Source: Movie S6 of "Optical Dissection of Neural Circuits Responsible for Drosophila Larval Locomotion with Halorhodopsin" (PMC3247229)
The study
The authors express halorhodopsin (eNpHR, a chloride pump driven by yellow light that silences neurons; here fused to YFP) in chosen neurons of Drosophila larvae with Gal4/UAS, and use light to study the circuits behind peristaltic crawling, in which a wave of muscle contraction runs from posterior to anterior segments, normally in about 1 s.

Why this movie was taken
It tests short silencing during crawling. An intact third-instar larva, fed all-trans retinal (needed for eNpHR to work), carries eNpHR driven by vGat-Gal4 (most or all motor neurons plus a small subset of GABAergic neurons). Yellow light (540-580 nm) is given to the whole body in 0.8 s pulses during peristalsis. Single greyscale view through a stereomicroscope; no fluorescent marker is being read out. Videos were captured at 30 frames per second; playback speed is not stated for this file. No clock, scale bar or label is visible in the first and last frames, and how the pulses show in the picture is not stated.

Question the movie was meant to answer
What happens to the wave of muscle contraction during and after a brief light pulse given in mid-wave?

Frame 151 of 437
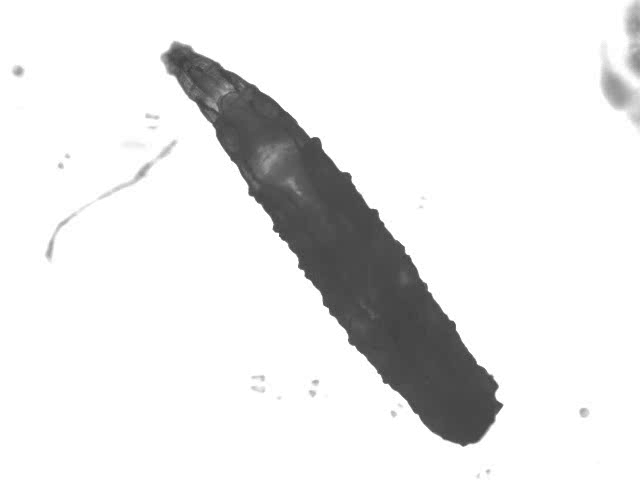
The larva crawls with a repeated set of body-wall muscles, each segment driven by glutamatergic motor neurons in the ventral nerve cord. Central circuits normally recruit these neurons from tail to head, so each segment shortens just before the next one forward, and the wave takes about 1 s to cross the body. Here nearly all motor neurons, plus a few GABAergic cells, carry eNpHR. Yellow light should pump chloride into them, hold them below spike threshold and cut transmitter release onto the muscles. A 0.8 s pulse in mid-wave then asks whether the central rhythm keeps its own time, so that contraction reappears farther forward, or whether the wave halts and resumes where it stopped, which would suggest that motor activity or its sensory consequences help carry it forward. The GABAergic expression complicates either reading.

At this moment the larva is straight and fairly extended, with its tapered head end stretched out and the blunt tail opposite. Cuticular folds recur along both flanks with no sharply shortened segment among them, so no strong contraction is obvious. One still cannot separate a pause between waves, a weak wave or light-induced relaxation, and nothing here shows whether the light is on.

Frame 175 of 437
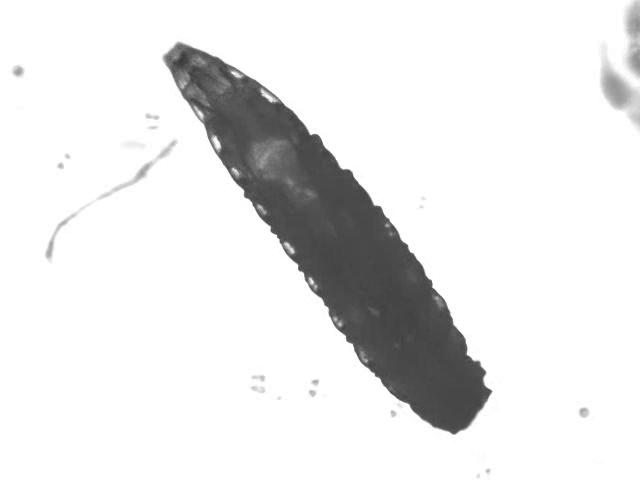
The larva goes from a near-still pause into what is probably the start of a forward wave. The tail holds its place for about 0.3 s, then moves headward, most of it late in the interval, while the head ends close to where it began, so the body shortens from behind. The opaque viscera also slide forward, filling the clear region behind the mouthparts in the last frames. In normal larvae the tail and gut move forward together when posterior segments contract, so some motor drive to the tail muscles is likely.

Before this, the mouthparts retract briefly and re-extend, and the whole body widens by several percent while its length hardly changes. Translucent, bulging pockets appear along the flanks, first in the thorax by about 0.3 s, then almost together through the abdomen within the next 0.2 s. These are probably hemolymph-filled spaces as the body wall swells away from the viscera. Rising wall-muscle tone, which could press fluid outward and flatten the body, fits a change that starts just before the tail moves, though simple fluid redistribution could also do it. Neither the pulse nor silencing can be identified, and passive recoil of the tail remains possible.

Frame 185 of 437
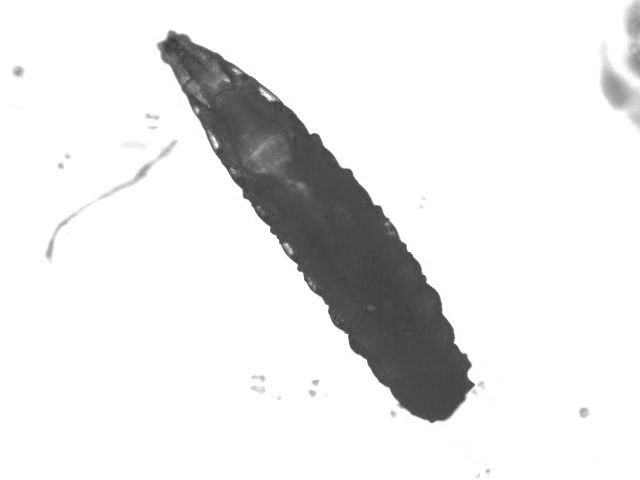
The larva is now sending a forward contraction wave through its posterior abdomen. The tail advances through most of the interval, and the hindmost segments shorten into rounder lobes separated by deeper furrows, while mid-body folds hardly move. The translucent flank pockets dim or close near the tail first, then farther forward, probably because contracting muscle tightens the wall against the viscera. This headward spread makes passive tail recoil, left open earlier, less likely, and suggests that posterior motor neurons are firing and releasing glutamate in sequence.

In the second half, the head end narrows and the mouthparts protrude while the wave is still far behind. The forward reach nearly offsets the shortening at the rear, so total length falls little. Pressure from displaced hemolymph and viscera could push the head out, perhaps with active head muscles. Nothing here shows effective silencing of the posterior muscles; whether a pulse will interrupt this wave remains open.

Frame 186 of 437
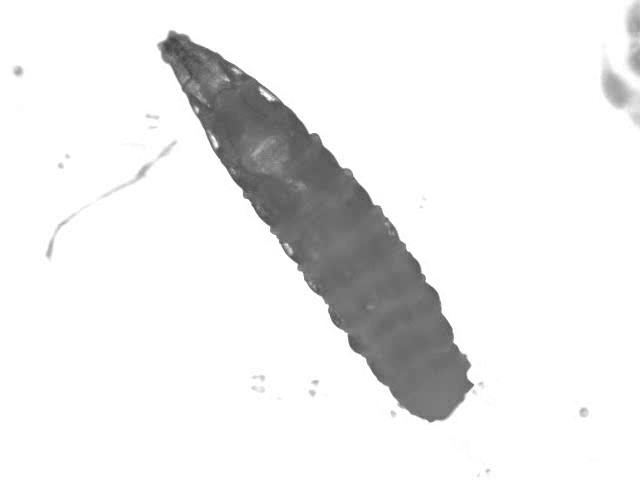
The yellow pulse has probably just reached the larva, catching the contraction wave while it is still in the posterior abdomen. Within one frame the whole body lightens and faint segmental bands appear across the abdomen, while the outline stays the same. This is too abrupt and uniform for muscle or fluid movement, and fits added light scattered back from the tissue, though a change in camera exposure cannot be fully excluded.

If this is the pulse, eNpHR should already be pumping chloride into motor neurons and hyperpolarizing them, since halorhodopsin currents in other neurons rise within milliseconds. The muscles have not visibly responded: the hindmost lobes and furrows keep their shape, the flank pockets stay where they were, and the mouthparts remain extended. A lag is expected, because calcium must be cleared and crossbridges must detach before contracted muscle lengthens. At 30 frames per second, one frame is only about 33 ms, so the unchanged posture does not argue against silencing.

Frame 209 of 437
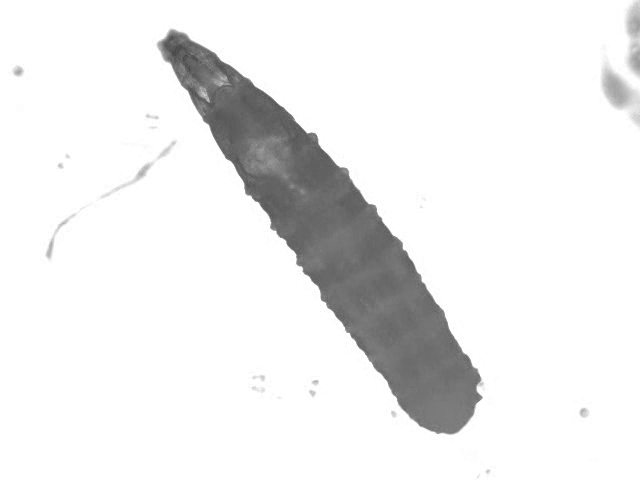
The posterior muscles lose their contraction and the wave collapses where it was, which fits eNpHR having silenced the motor neurons. The tail slides back while the head stays anchored, and the hindmost lobes flatten as their segments lengthen. Most of this takes about 10 frames (roughly 0.3 s at the capture rate), then the larva lies almost still, with no contraction appearing farther forward. Without new glutamate release, muscle force decays, and elastic cuticle and internal pressure probably restore segment length.

The flank pockets close along the whole body and the thorax narrows, probably because hemolymph pushed forward by the wave returns to the lengthening rear. Pocket closure is therefore not a reliable sign of contraction, as an earlier note took it to be, and simple loss of tone is a poor explanation for their appearance.

The lightened bands persist, so the pulse probably continues. The stillness shows blocked motor output; whether the central rhythm is still advancing unseen remains open, and the vGat-Gal4 GABAergic cells may contribute.

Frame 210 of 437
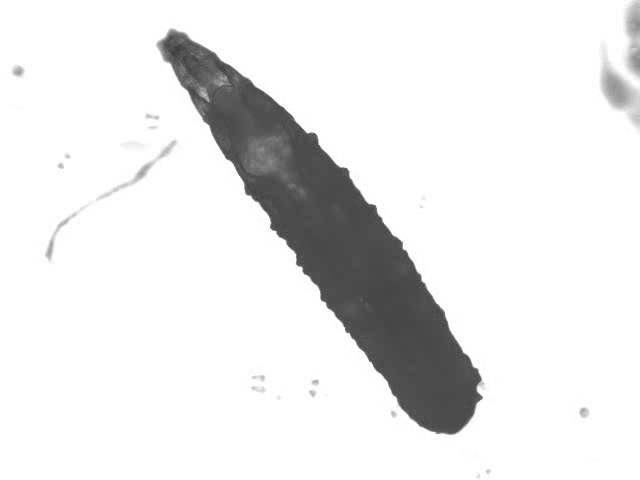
The yellow pulse has probably just ended, releasing the motor neurons while the larva is still fully relaxed. Within one frame the body darkens again and the abdominal bands vanish, reversing the earlier lightening. The light phase ran from frame 186 to 209, 24 frames or 0.8 s at the capture rate, which matches the stated pulse and makes a chance exposure change unlikely.

eNpHR pumps only while lit, and in other neurons its current decays within milliseconds, so membrane potential should now be recovering and spiking could resume. The muscles show no response yet: the tail stays slid back, the hindmost segments remain long and the head has not moved. One frame (about 33 ms) is short for motor drive to restart and build visible force.

The larva is now poised for the key test. Contraction reappearing farther forward would suggest a central rhythm that kept time; contraction resuming near the posterior abdomen, where the wave collapsed, would suggest that it was held; and a start at the tail, that it was reset.

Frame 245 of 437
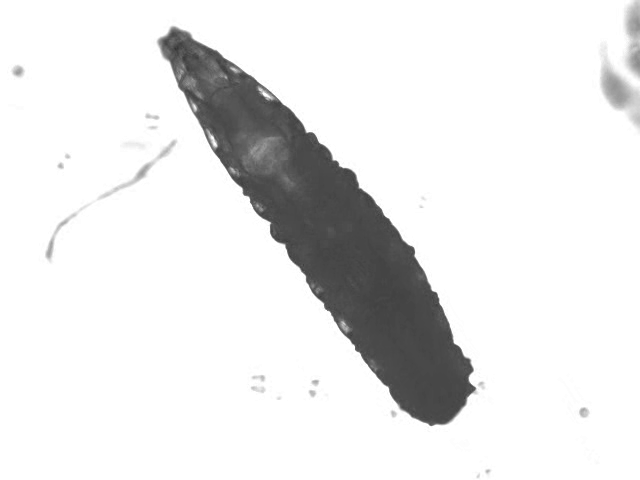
The motor system restarts the contraction wave in the posterior abdomen, near or slightly ahead of where it collapsed. For about 0.2 s after the light ends the larva barely moves. Then paired lobes with deep furrows form behind mid-body and travel headward into the anterior abdomen, while the segments behind them smooth out. The tail shifts forward early, then holds its place instead of sliding back.

A rhythm running on at normal speed should have carried contraction near the head during a 0.8 s pulse, so this favours a held wave: motor activity, or sensory feedback from contraction, probably helps recruit the next segment. A slowed central rhythm, a brief unseen restart at the tail, or silencing of the GABAergic cells remains possible.

Thoracic flank pockets reopen ahead of the wave, supporting forward displacement of hemolymph; later posterior pockets probably mark relaxed wall behind it. The head has not advanced, so the stride is unfinished.

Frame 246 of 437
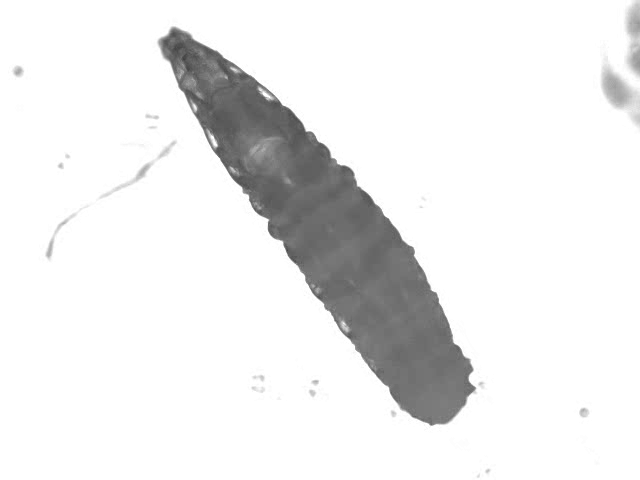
A second yellow pulse has probably just reached the larva, this time catching the contraction in the anterior abdomen. The body lightens and the segmental bands return within one frame, exactly 60 frames (2.0 s at the capture rate) after the first onset. That spacing suggests timed pulses rather than delivery matched to a wave position.

The motor neurons should already be hyperpolarizing, but the muscles have not relaxed. The contracted lobes and furrows remain, one lobe edging slightly headward as leftover force would allow, while the tail, head and flank pockets hold still.

The larva has had about 1.2 s without light, yet the wave has not crossed the body. Recovery was therefore slow, which weakens the earlier argument that assumed a rhythm of normal speed. This pulse offers a better test: a restart in the anterior abdomen would support a position-specific hold, whereas another posterior restart would favour a reset.

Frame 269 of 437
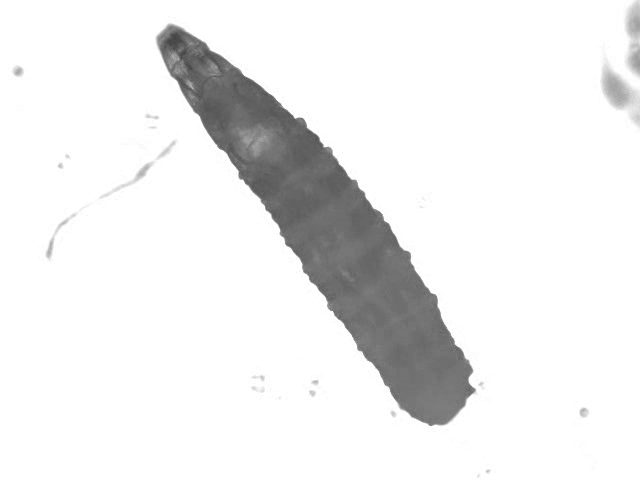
The second contraction collapses in the anterior abdomen, again fitting eNpHR cutting off motor drive to the muscles. The lobes and furrows persist for about 0.13 s, then mostly flatten over the next 0.2 s, and by frame 257 the folds are evenly spaced. The body then stays nearly still while the lightened bands persist, with no contraction farther forward, so silencing stops this wave at a second position.

This time the tail keeps its place. As the contracted segments lengthen, the tissue ahead shifts headward and mid-body folds behind slip slightly tailward, probably because the stretched posterior segments recoil. The head edges forward and broadens, perhaps from relaxing head muscles and returning hemolymph.

The flank pockets close both ahead of and behind the collapsed contraction. This corrects the earlier reading of posterior pockets as simply relaxed wall: they probably need fluid displacement or wall tension from active contraction. Whether the central circuit still holds the wave's position is untested until the light ends.

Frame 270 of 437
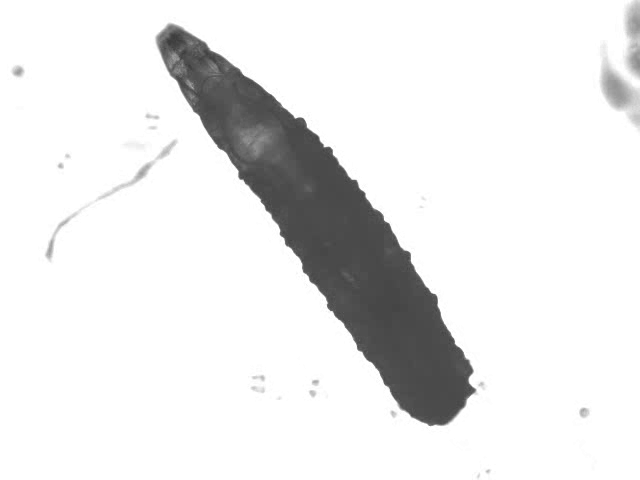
The second yellow pulse has probably just ended, freeing the motor neurons from chloride pumping while the body-wall muscles are still slack. The body darkens and the segmental bands vanish within one frame. This light phase spans frames 246 to 269, again 24 frames or 0.8 s at the capture rate, so both pulses match the stated duration.

The larva itself has not visibly moved: the tail stays forward, the flank folds remain evenly spaced and the head keeps its position. That is expected, because contraction took about 0.2 s to reappear after the first pulse.

With no segment visibly contracted, little feedback from active shortening should remain to mark where the wave stopped. A restart in the anterior abdomen would therefore suggest that central circuits kept the position. However, the tail did not slide back this time, so stretch receptors could still sense an unfinished stride. A restart near the tail would favour a reset.

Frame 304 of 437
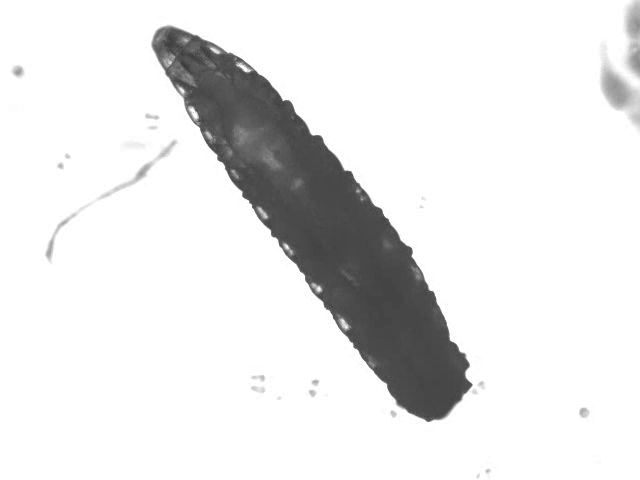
The motor system restarts contraction in the anterior abdomen, about one segment ahead of where the second pulse stopped it, with no clear new wave from the tail. The body barely shortens for about 0.2 s, then a contraction peak passes forward: the anterior abdominal segment shortens most at about 0.4 s, the next at about 0.55 s and the one ahead of that, near the thorax, at about 0.7 s. That is roughly 0.13 s per segment. Each segment lengthens again as the next one shortens, the anterior folds are pulled headward, and the tail creeps forward only slightly.

Two pulses have now been followed by restarts close to two different stopping points, which favours a held position over a reset. Either central circuits kept it, or stretch receptors sensing the unfinished stride guided recovery; rebound firing after inhibition, known in larvae whose motor neurons carry eNpHR [PMC6029800], may add drive, and a weak posterior restart cannot be excluded.

From about 0.9 s after the light the mouthparts draw in and the front of the body broadens, and by about 1 s movement has mostly stopped. The wave has therefore probably reached the thorax without net advance of the head. Flank pockets open first in the thorax, then almost together through the abdomen, and persist while the body is nearly still, so visible shortening is not needed to keep them open, though wall tone may be.

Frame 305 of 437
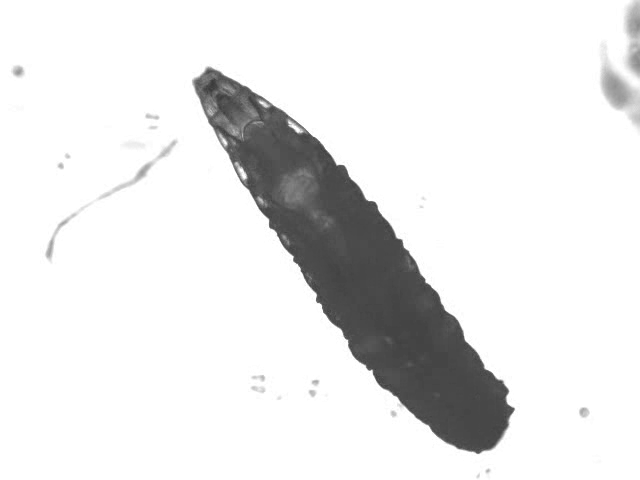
The larva did not make this move. A body of nearly unchanged length lands well tailward of its last position within one frame, and the posture and flank pockets switch everywhere at once. Crawling muscle could not do that in about 33 ms. The surrounding marks stay put, so the movie has probably cut to another moment in the same field, perhaps an earlier stride or another trial. The recovery after the second pulse therefore ends unresolved, since whether the head would have completed that stride is not shown.

In the new footage, the larva appears to be in mid-wave. Rounded lobes and deep furrows mark the posterior half, the head is narrow with its mouthparts forward, and flank pockets are open in the thorax but faint or closed farther back. This resembles the posture before the first pulse, so posterior motor neurons are probably driving a forward wave, though one frame cannot show its direction. The body is dark and unbanded, so the light is probably off. Earlier pulse timing cannot be carried across the cut.

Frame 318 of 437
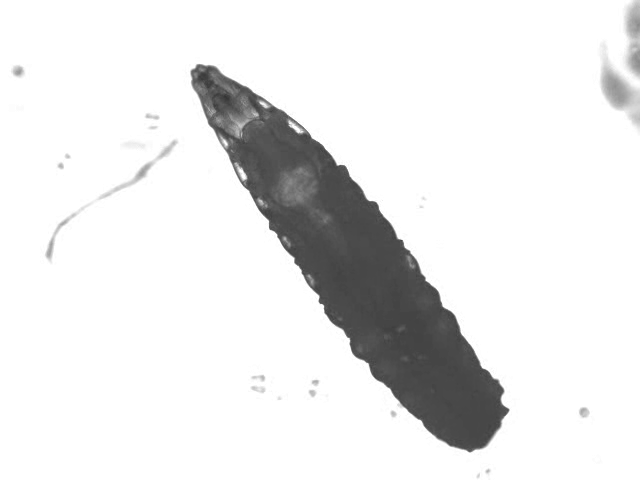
The larva is probably driving a slow or early forward wave rather than one well under way, as the last note suggested. Over about 0.4 s at the capture rate, the tail creeps slightly but steadily headward, by little more than 1% of body length. The rounded posterior lobes and internal spots near them shift the same way, and a posterior abdominal segment shortens further, while the mid-abdominal folds hardly move. This rear-first shortening fits posterior motor neurons regaining or building drive, but no contraction peak has clearly passed from one segment to the next.

The head responds separately: late in the interval the mouthparts push forward and the tip extends. Pressure from the rear may help, but active head muscles are also likely. Flank pockets brighten and widen in the mid-abdomen, probably as hemolymph is displaced ahead of the posterior contraction.

The body stays dark and unbanded, so the light is probably off. The slowness could be recovery from a pulse before the cut, which is not shown, or a naturally weak stride.

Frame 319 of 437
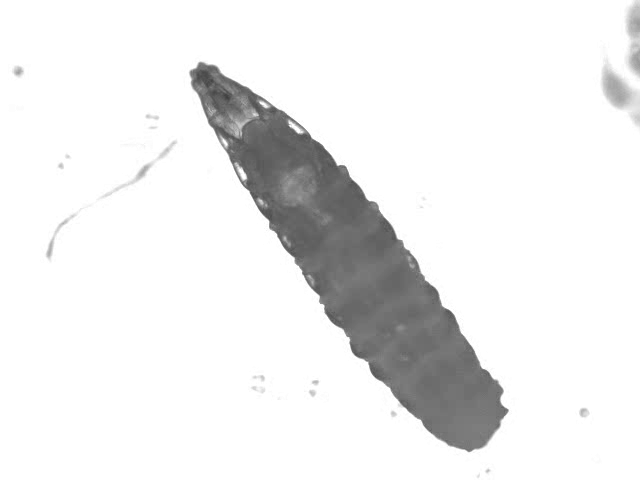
A third yellow pulse has probably just reached the larva, while its posterior segments are only partly shortened and before a clear contraction peak has moved forward. The body lightens and the segmental bands return within one frame, as at the two earlier onsets, so the dark stretch since the cut was indeed light-off.

eNpHR should now be hyperpolarizing the motor neurons, but the posterior muscles have had no time to slacken: the tail, rounded lobes, furrows and flank pockets keep their positions. The head tip and mouthparts edge slightly forward, continuing the push already under way, probably from leftover muscle force or pressure; this is too brief to show that head muscles escape silencing.

If the pulses kept their 2.0 s spacing, an unseen one would have ended about 1.2 s earlier, making slow recovery a plausible reason for the weak drive. Backward tail slippage next would show that the small headward creep depended on active contraction.

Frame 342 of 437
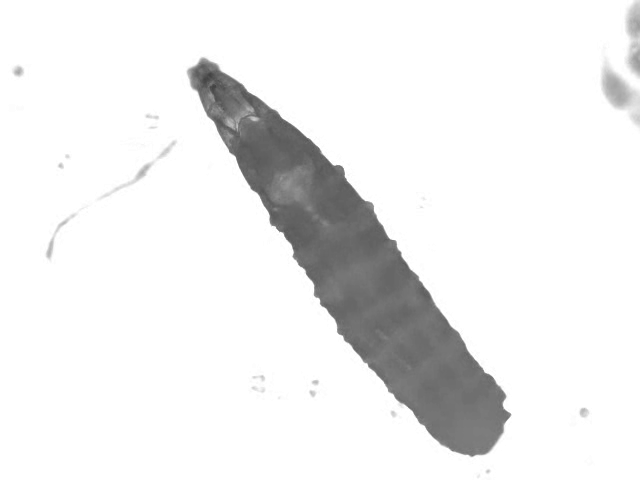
The motor system loses drive for a third time: the posterior muscles relax, and no contraction appears farther forward. The rounded lobes and open furrows persist for about 0.13 s, then mostly flatten over the next 0.13 s, leaving small, evenly spaced folds. The tail slips back by about as much as it had crept forward since the cut, so that creep did need active force. The larva becomes longer and clearly slimmer along its whole length, as expected if wall muscles slacken and elastic cuticle and internal pressure restore their length. It then stays nearly still under the lightened bands, which suggests lasting silencing.

The flank pockets shrink all along the body and close by about 0.27 s, although the tail slips back less than half as far as after the first pulse. Hemolymph returning to a lengthening rear, proposed after that pulse, is therefore probably not enough; closure after all three onsets suggests that the pockets need body-wide muscle tone, with fluid filling or leaving them as that tone changes.

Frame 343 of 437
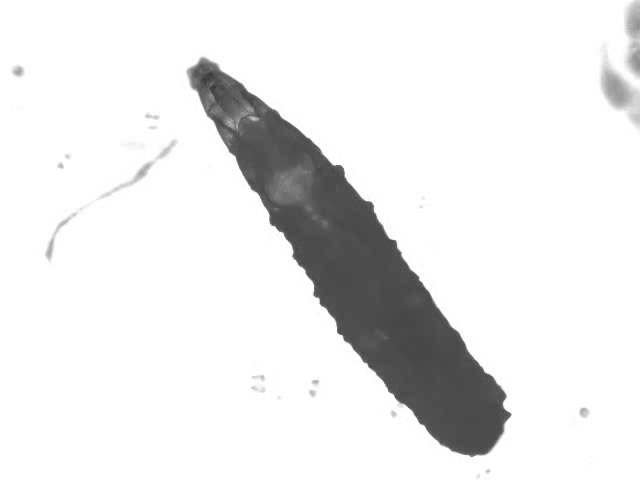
The third yellow pulse has probably just ended, so the motor neurons are freed from chloride pumping while the body-wall muscles are still slack. The body darkens and the segmental bands vanish within one frame. The light phase runs from frame 319 to 342, again 24 frames or 0.8 s at the capture rate, so all three pulses have the stated length.

The larva itself has not moved: the small flank folds, tail and extended head keep their places, and the flank pockets stay closed. Muscle tone has therefore not visibly returned, as expected when earlier contractions took about 0.2 s to reappear. Part of that delay may be chloride loaded during the pulse, which could weaken inhibition or make it briefly excitatory, but this is a guess.

This restart will separate hold from reset poorly, because the wave was stopped in the posterior segments, where both predict contraction. It can better test whether the recovery delay repeats and whether pocket opening accompanies returning tone.

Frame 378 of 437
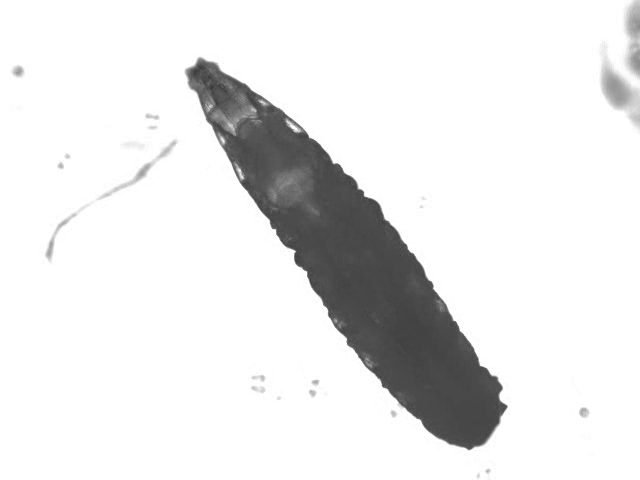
The motor system restarts contraction in the posterior-to-middle abdomen, at or about one segment ahead of the interrupted posterior wave, then sends it headward. The larva barely shortens for about 0.2 s after the light. By 0.4 s, lobes and deep furrows have formed there, and by about 1.2 s they have reached the anterior abdomen, with smoother segments behind. The tail creeps forward only about as far as it had slipped back, and the segments just behind the contraction lengthen, so no clear new contraction comes first at the tail. The last note expected this restart to be poorly informative, but its location favours a held position over a full reset; a weak, unseen posterior restart remains possible.

The peak steps forward at roughly 0.25 s per segment, whereas a normal wave crosses the whole body in about 1 s. Motor recruitment is therefore still slow, perhaps because the neurons or circuit are recovering.

Flank pockets reopen in the thorax as contraction returns and later behind the wave, supporting a link with wall tone. The mouthparts retract, then re-extend to about their starting position, so the head muscles are probably active again, but the stride is unfinished.

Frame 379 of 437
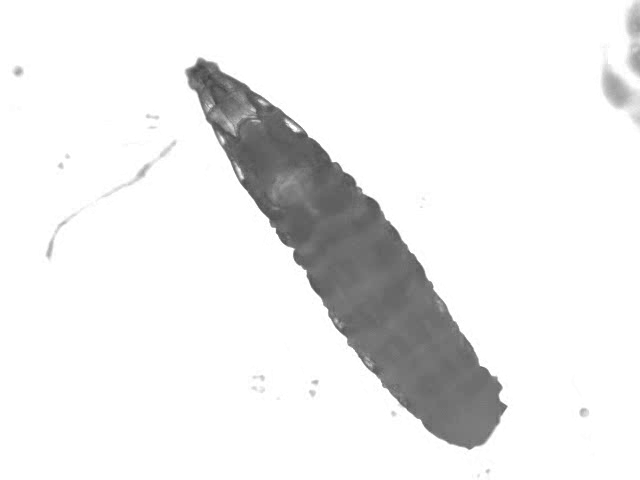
A fourth yellow pulse has probably just reached the larva, catching the restarted contraction in the anterior abdomen before it could enter the thorax. The body lightens and the segmental bands return within one frame, 60 frames (2.0 s at the capture rate) after the third onset. The regular spacing therefore holds after the cut too, and the larva again had only about 1.2 s of darkness, too little to finish a stride.

eNpHR should already be hyperpolarizing the motor neurons, but the muscles still carry their earlier force: the anterior lobes and furrows, tail and extended mouthparts keep their places. The flank pockets also remain open in the thorax and behind the wave, so wall tone has probably not yet fallen.

The wave is caught about where the second pulse stopped it, making this a useful repeat. A restart here after the light would strengthen the case for a held position, while contraction starting at the tail would favour a reset.

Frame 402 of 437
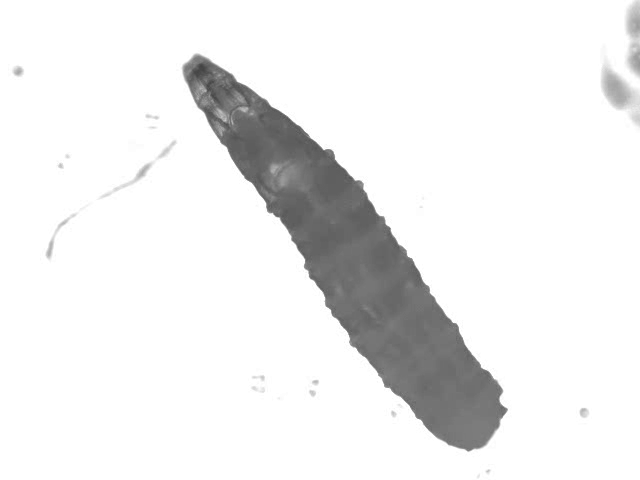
The motor system loses drive for the fourth time, and the contraction collapses in the anterior abdomen instead of entering the thorax. The lobes are already softening by about 0.13 s, are mostly flat by 0.27 s and have given way to small, evenly spaced folds by 0.4 s. The larva then lies almost still under the lightened bands, with no contraction farther forward, so silencing probably lasts through the pulse.

The tail keeps its place, so the relaxing segments lengthen forward: viscera in the front of the body shift headward, and the head tip advances slightly and broadens. This repeats the second pulse and again fits elastic and pressure-driven recovery. The tail's anchorage probably comes from grip on the substrate, since little muscle tone should remain.

The flank pockets shrink first in the thorax and slightly later behind the wave, all closing by 0.27 s. Loss of tone fits, but the uneven timing suggests that hemolymph redistribution contributes. Whether the wave's position is held remains untested until the light ends.

